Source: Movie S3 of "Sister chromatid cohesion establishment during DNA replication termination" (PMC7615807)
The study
The authors use single-molecule fluorescence imaging in Xenopus laevis egg extracts to ask what happens to cohesin, a ring-shaped protein complex already loaded on DNA, when that DNA is replicated. No cells are filmed; the DNA is lambda DNA tethered to a surface.

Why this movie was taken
It belongs to experiments in which replication starts from multiple origins on the same DNA, so that forks can converge. The single narrow strip appears to show one tethered DNA molecule lying horizontally. Magenta is recombinant Xenopus cohesin labelled with JF646, loaded before replication. Red is Fen1-mKikGR, a fluorescent protein that marks newly made (nascent) DNA. Unreplicated DNA is not itself labelled in these colours. In the related experiment a high-salt wash followed a period of replication; it is unclear whether the movie includes it. There are 33 frames; the frame interval and scale are not stated, and no clock or scale bar is visible in the frames provided.

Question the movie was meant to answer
What happens to pre-loaded cohesin on a DNA molecule replicated from multiple origins?

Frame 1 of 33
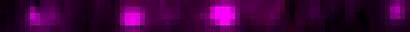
A single lambda DNA molecule, tethered to the surface and bathed in Xenopus egg extract, carries cohesin rings loaded before replication. Cohesin (Smc1, Smc3, a kleisin and a SA/STAG subunit) is known from other work to enclose DNA topologically and, after replication, to hold sister chromatids together. In extract, licensed MCM2-7 helicases are activated into CMG, which unwinds DNA at the front of each fork; Fen1, which trims Okazaki fragment flaps, associates with the new DNA behind it, so Fen1-mKikGR should mark growing replication tracts. With several origins firing, forks must both meet cohesin and meet each other. The test is whether a ring is bypassed, pushed ahead, evicted, or passed onto the sisters, and what becomes of it where forks converge.

At this moment the DNA appears essentially unreplicated: no Fen1 tract stands out from the faint background. JF646-cohesin occupies four separate sites, two strong ones in the interior and weaker ones toward either end of the strip. The stronger foci probably hold more than one complex, though labelling or illumination could also differ. One frame cannot show whether these rings are stationary or sliding, so their positions serve as the starting map against which fork-driven movement can be judged.

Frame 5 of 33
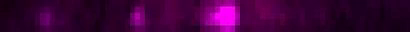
Cohesin is being redistributed and partly lost before replication is clearly under way, so forks are an unlikely cause. The weak complex near the right end vanishes by the second frame and does not return. In the same step the left-end complex loses its brightest part, leaving a dimmer focus slightly farther in, while the left interior focus narrows and dims over the first frames. As that focus begins to dim, a separate cohesin spot appears between it and the left-end complex, stays for three frames and is gone by now. One ring probably left the cluster and slid along the DNA before releasing or bleaching, though a ring arriving from elsewhere is possible. In egg extract, Wapl is known to open cohesin's exit gate, which could explain true release; photobleaching would look the same here.

The brightest cluster holds its place and its signal, suggesting several stably bound complexes. Fen1 flashes to its right at frame 4 only, so this was probably a passing particle or brief binding. A much fainter Fen1 patch between that point and the cluster, just detectable at frame 5, could be a first origin if it persists.

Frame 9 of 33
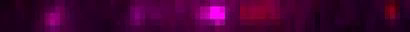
Replication has now started beside the brightest cohesin cluster. The faint Fen1 patch first detectable at frame 5 strengthens steadily over the last three frames into a short tract of nascent DNA, which marks an origin a short distance to the cluster's right rather than at the cluster itself. In the last frame it lengthens toward the cluster while its far edge stays put, so one fork is probably advancing on cohesin.

As the tract grows, the cluster's fork-facing edge retreats and its peak shifts away, joining a weaker shoulder of cohesin on the far side that hardly moves. The cluster is therefore being gathered more than carried. The other foci do not retreat the same way, arguing against whole-molecule drift. The fork may be pushing the nearest rings ahead, but a gap still separates the cluster from visible Fen1. Loss of the nearest complexes, free sliding, or an unlabelled CMG running ahead of detectable Fen1 would fit too.

The left interior focus keeps fading slowly with little Fen1 nearby, so that loss needs no fork. Fen1 also appears near the right end in this frame only: possibly a second origin, if it persists.

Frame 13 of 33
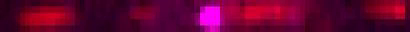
Replication is now running from several sites on this DNA, so converging forks are being set up, though no tracts have merged yet. The Fen1 signal near the right end persists and extends inward, confirming it as a replication tract. A new tract starts at the left-end cohesin site and spreads both ways, as expected for two forks leaving one origin. A fainter Fen1 patch appears last, at the left interior site.

At both left sites, cohesin falls to background within one frame, just as Fen1 appears. That coincidence favours displacement by new forks, though release or bleaching remains possible. Cohesin loading in egg extract depends on licensed MCM2-7 (PMC8056035), which could explain why origins fire at cohesin sites; chance could too.

The middle tract grows both ways. Its outward fork now carries a faint cohesin signal at its leading edge, at a place where no focus stood before, so it is probably moving dim rings outward. Toward the brightest cluster, Fen1 reaches the cohesin edge by frame 13. That edge rebounds once, at frame 12, but remains about 4% of the strip behind its position before the tract formed. The retreat is thus real, although the rebound shows that the cluster can still slide back.

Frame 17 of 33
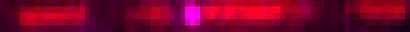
The replication fork now appears to be pushing the main cohesin cluster along the DNA. From about frame 14 the whole cluster moves left in successive steps, by about 5% of the strip, away from the tract that had reached it. Nascent DNA marked by Fen1 fills the stretch it vacates, right up to its trailing edge. The outer tracts keep their positions, so the whole molecule is not drifting. Earlier only the near side of the cluster gave way; now both edges move together, which supports sustained pushing. A ring sliding freely with the fork following remains possible. Translocation with the fork is one of the fates seen when forks meet cohesin in this extract, alongside removal and incorporation into replicated DNA (PMC8056035).

The cluster narrows to about half its former width as it moves, and its summed signal falls modestly. Compaction against the fork probably explains the narrowing, with loss of a few rings possible; its saturated core hides the true total. No obvious cohesin is left on the new DNA behind it, so most rings have not yet been bypassed or transferred to the sisters. At the other end of the middle tract, the faint cohesin keeps moving outward with the leading edge.

The left interior tract lengthens toward the cluster, so cohesin is now caught in a shrinking gap between two probably converging forks. The middle tract's Fen1 dips for one frame and recovers, so it is not lost replication.

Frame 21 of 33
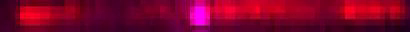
The main cohesin cluster has stopped moving left and is now held between two replication tracts. It hovers through frame 19, then shifts back to the right by about 2% of the strip over the last two frames. Fen1 from the left interior tract reaches the cluster's other side at frames 19 and 20, just as this reversal begins, so a second, converging fork may be blocking or pushing it back. The shift is small, however, and DNA fluctuation or free sliding could also explain it. The cluster stays bright and compact, so approach from both sides has not visibly evicted it.

On the cluster's right, the middle tract extends outward while the right-end tract grows inward from frame 19. Their gap narrows and carries faint Fen1 by frame 21, but at about half the signal of the tracts, so these forks are converging without having clearly met. Faint cohesin rides at the middle tract's leading edge, facing this gap, through frame 20 and is hardly detectable at frame 21. A second, much smaller group of rings is therefore probably being carried toward another termination site.

Fen1 dims on the inner tracts at frame 18 and on both left tracts at frame 21. The first dip recovered, so Fen1 turnover or DNA leaving focus is likelier than lost nascent DNA.

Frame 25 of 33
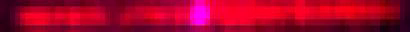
The main cohesin cluster now sits where two forks have probably converged, and it stays on the DNA. After its dip at frame 21, Fen1 from the left interior tract recovers and again lies against the cluster's left side by frames 23–25, while nascent DNA abuts its right side. The cluster no longer moves in a sustained direction, as expected if opposing forks confine it.

Cohesin dims for one frame, at 22, and returns by the next, so it was not evicted. During that dimming, Fen1 can be read at the cluster's own position and runs across it without a visible gap. Nascent DNA may therefore be continuous there, but signal spreading from both sides could hide a short unreplicated stretch. Colocalization alone cannot show that cohesin entraps both sisters.

The middle and right-end tracts join into a continuous stretch at frame 25. The faint cohesin between them is seen at frame 23, weakly at frame 24, and no longer when the tracts join. Those few rings were probably released at this second meeting point, unless they bleached or spread out of view; retention at the main cluster is thus not matched here. Elsewhere, the left-end tract grows inward, leaving a narrow, partly filled gap before the left interior tract.

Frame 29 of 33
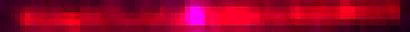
The cohesin cluster stays on the DNA while synthesis around it appears nearly complete. Fen1 summed along the molecule has stopped rising since about frame 23 and now only fluctuates, as expected once little unreplicated DNA remains, although Fen1 turnover could also balance slow synthesis. The cluster remains bright and compact at the probable convergence site; its slight leftward shift is no larger than earlier fluctuations. Prolonged retention argues against prompt eviction when forks meet, and would fit rings passing onto the sister DNAs. Rings trapped on a short unreplicated stretch would look the same.

Left of the cluster, Fen1 on the interior tract drops at frame 26 and stays mostly weak. The inward part of the left-end tract dims at the same time but has largely returned by frame 29. The former gap between these tracts now carries Fen1 almost as strong as its surroundings, so those forks have probably met. Replicated DNA does not revert, so the weaker interior tract may reflect Fen1 leaving as Okazaki fragments mature, though bleaching or focus could contribute.

The middle and right-end tracts both dim at frame 27 and recover. A narrow Fen1 gap at frame 28 lies inside the middle tract, on DNA already marked as replicated, while their junction stays filled. Such gaps therefore report Fen1 occupancy, not unreplicated DNA.

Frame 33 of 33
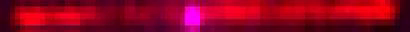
The cohesin cluster remains on the DNA to the end of the movie, at the probable convergence site. It creeps slightly left, no farther than its earlier fluctuations, so no fork is visibly driving it any more. It looks narrower in the last two frames, but its width fluctuates, so loss of a few rings is uncertain. Of the four starting sites, only this cluster's cohesin clearly persists: it was probably pushed by a fork, then retained as a second fork approached. Transfer onto both sisters would explain this, but so would rings on unreplicated DNA or holding just one sister. Its signal shows no steady decline since it was first confined, so bleaching has not been fast enough to erase a cluster this bright.

Fen1 strengthens toward the right end from frame 31, most clearly in frames 32–33. That DNA has carried Fen1 since the right-end origin fired, so renewed binding or a change in focus or DNA tension is likelier than new synthesis. Left of the cluster, Fen1 briefly recovers at frame 31, then fades. Total Fen1 stays level, in keeping with a largely replicated molecule, but complete replication is unproven.

Fen1 never disappears across the whole molecule, so no high-salt wash is evident, and salt-resistant cohesion is not tested here.

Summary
Extract replisomes unwind the tethered DNA, and Fen1, which processes Okazaki fragments, marks the nascent DNA behind them. Cohesin rings loaded beforehand lie in the forks' path. At frame 1, cohesin occupied four sites and no Fen1 tract was evident. Over frames 1–5, the weak right-end complex vanished and both left foci dimmed, before forks were clearly present. By frame 9, a tract had started to the right of the brightest cluster, and Fen1 appeared near the right end. By frame 13, tracts had also begun at both left cohesin sites, where cohesin fell to background within a frame as Fen1 appeared. The main cluster's fork-facing edge retreated over frames 6–13; then, over frames 14–17, the whole cluster moved left and narrowed while nascent DNA filled the stretch behind it, probably because a fork pushed it. Meanwhile, the other fork of the same tract carried a faint cohesin signal outward. The left interior tract reached the main cluster from the other side at frames 19–20, dimmed, and abutted it again by frames 23–25. The middle and right-end tracts joined at frame 25, by when the faint cohesin between them had gone. Total Fen1 then levelled off, and the main cluster stayed to frame 33.

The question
The movie answers this partly. The main cohesin cluster was probably pushed by one fork (clearest in frames 14–17), confined as a second arrived (frames 19–25), and retained at the probable convergence site to frame 33. Prompt eviction is therefore unlikely for this cluster, though its saturated signal could hide partial loss. The other three sites lost their cohesin, either before visible replication or as Fen1 arrived, and faint rings moved by the opposite fork were no longer detectable once that fork met its neighbour. Release, displacement and bleaching remain possible there. Earlier work in this extract also saw cohesin move with forks, leave, or enter replicated DNA (PMC8056035). Retention fits transfer of cohesin onto both sisters, but the movie cannot show it: the rings could encircle one sister or a short unreplicated stretch. Fen1 ran across the cluster's position when cohesin briefly dimmed at frame 22, so any such stretch must be short. No high-salt wash is evident, and only one molecule is shown.

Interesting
1. Three replication tracts began at or near initial cohesin sites. Cohesin loading, known to depend on licensing in extract (PMC8056035), may have left rings beside MCM2-7, or both may favour the same DNA. Confidence is low with so few sites. Labelling MCM and comparing many molecules with randomized positions would test this.

2. The two forks of the middle tract both seemed to move cohesin, but the bright cluster outlasted fork convergence while the faint signal did not. More rings, or acetylated rings resisting Wapl, may survive better, or the faint signal may simply have bleached. Confidence is high for the bright cluster and moderate for the faint one. Wapl depletion, lower laser exposure and bleaching-step counts would separate release from bleaching and estimate ring number.

3. Fen1 left of the cluster weakened and partly recovered, while the tract on its right stayed stronger. This could reflect Fen1 turnover, different maturation of the new DNA, or DNA leaving focus. Confidence is moderate for the difference and low for its cause. Labelled nucleotides and PCNA, imaged with a total-DNA stain, would distinguish these and reveal unfinished replication.

